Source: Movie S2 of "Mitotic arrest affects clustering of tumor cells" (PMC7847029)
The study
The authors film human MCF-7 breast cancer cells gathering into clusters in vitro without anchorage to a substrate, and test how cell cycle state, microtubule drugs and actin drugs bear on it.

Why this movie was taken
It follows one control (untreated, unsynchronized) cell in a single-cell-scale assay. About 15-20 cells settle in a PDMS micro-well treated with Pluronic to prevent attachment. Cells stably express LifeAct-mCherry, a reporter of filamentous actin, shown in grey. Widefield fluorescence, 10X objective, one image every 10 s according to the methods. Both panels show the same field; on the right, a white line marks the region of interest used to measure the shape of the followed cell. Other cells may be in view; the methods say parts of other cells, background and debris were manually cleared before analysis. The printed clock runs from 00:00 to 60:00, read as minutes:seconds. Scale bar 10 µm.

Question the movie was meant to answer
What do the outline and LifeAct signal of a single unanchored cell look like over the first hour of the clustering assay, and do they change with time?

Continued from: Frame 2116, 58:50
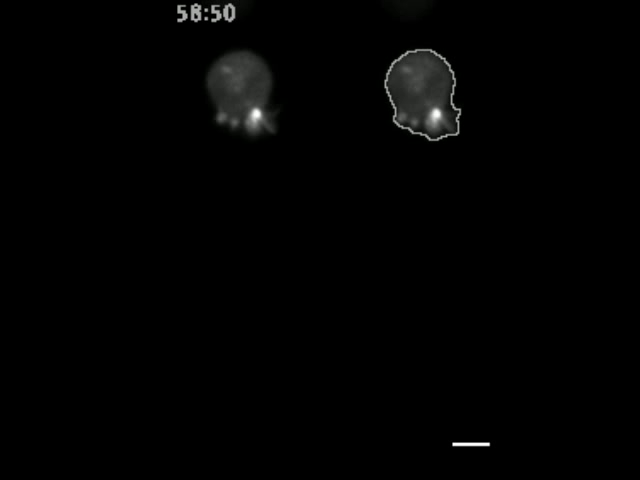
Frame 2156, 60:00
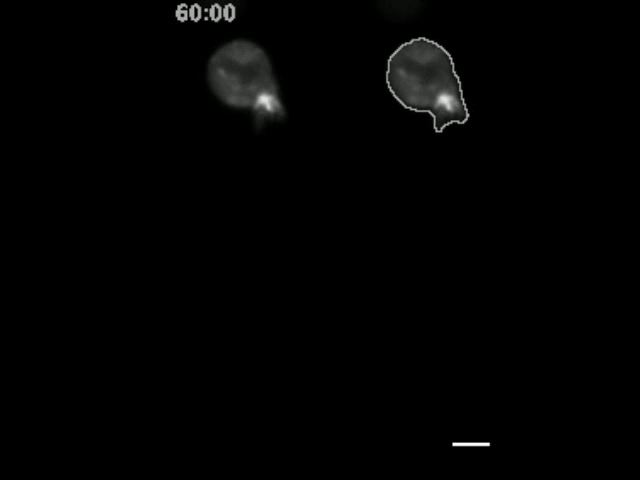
The cell consolidates its active pole into one F-actin site in the last minute, still extending and withdrawing projections from it. The two weak foci on the other side fade and are gone by 59:40, leaving that flank smooth. Meanwhile the intense focus fans into prongs, and by 59:30 it sends out a curved, LifeAct-containing spike reaching roughly 8 µm from the focus, beside a dimmer projection. The spike fades and shortens within about 20 s, and by 60:00 the focus has loosened into a V whose arms lead toward two short, faint points. Disassembly or contraction could remove the weak foci, but the dim interior emerges over the same period, so rolling may have hidden them.

The cell's smooth side ends within roughly 4-6 µm of the dim cell, without touching it, while its projections point away.

Over the hour, this cell keeps a smooth body and one persistently active pole whose shape cycles within tens of seconds to minutes, without visible contact or obvious decline. Such projections could help catch neighbours, but this movie does not show that.

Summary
MCF-7 cells without focal adhesions depend largely on their own cytoskeleton for shape. In suspended cells generally, a tensed actomyosin cortex rounds the body while local actin assembly or cortical weakening pushes out protrusions. This cell shows both regimes at once: a smooth, rounded body about 18 µm across, and one LifeAct-rich pole that it keeps remodelling for an hour.

The pole starts with a spike (00:00), condenses (03:30, 10:00), then rebuilds a cone (17:30). It later makes several fingers with separate foci (27:40), lone spikes (29:40, 33:40) and paired 8-10 µm legs (42:50) that collapse within 40 s (43:30). A crown of projections (46:20) narrows by 51:20, and one intense focus with short points remains at 60:00. Actin assembly probably extends these protrusions, while contraction and disassembly withdraw them, but LifeAct cannot separate these processes. Rolling changes some views; it explains little when internal landmarks hold nearly still, as at 28:20-31:40 and 55:10-57:40. The followed cell touches no other cell, though it ends roughly 4-6 µm from one.

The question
The movie answers clearly for this one cell: its outline and LifeAct signal are both asymmetric and keep changing. The outline is a round body with a variable pole: spiked at 00:00, tapered at 17:30, notched at 27:40, multi-lobed at 43:30 and two-pointed at 60:00. It looks nearly round only for short spells, mainly within 13:20-17:00, when the pole may face the objective. LifeAct is diffuse in the body and concentrated at the pole as foci, bands or streaks, most often at protrusion bases. Changes take tens of seconds to minutes, with no trend toward rounding or quiescence. The diffuse body signal falls by about a quarter, mostly by 20:00, which bleaching or focus could explain; the pole's signal does not fade with it. A large neighbour in the same field also remodels LifeAct-rich projections, but one movie cannot show how general this is, what drives it, or whether it promotes clustering.

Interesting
1. The cell keeps one dominant active pole although its orientation swings about 160° between 00:00 and 60:00. At 31:40-34:40 internal landmarks turn with the pole by about 20°, as if it were fixed to the cell. Suspended tumour cells of several types, including breast, keep an intrinsic pole rich in ezrin and F-actin, which myosin activity supports (PMC5830403); this pole could be related. I am fairly confident of the persistence, less so of its cause. Volumetric imaging with nuclear, centrosome and ezrin markers would test it.

2. F-actin often condenses at the bases of protrusions, and spikes and rounded lobes arise from the same pole. This could reflect alternating assembly and contraction, with some blebbing. In the study's companion movies, one latrunculin A-treated cell stays round with no such pole, and one CK666-treated cell is round with only fine projections, so the pole probably needs actin assembly and Arp2/3. Confidence is moderate, with one cell per drug. Imaging membrane, myosin II and LifeAct together would show which comes first.

3. The cell moves about 97 µm in the hour, and its pole comes to trail. The large neighbour moves nearly as far by 43:30, but the dim pair much less. The latrunculin A cell, without an active pole, still travels roughly 140 µm, and cells in the control well movie collect at one side of the well. Passive drift or rolling is therefore likeliest, and the pole need not power it. Tracer beads would show whether flow or a sloping floor carries the cells.

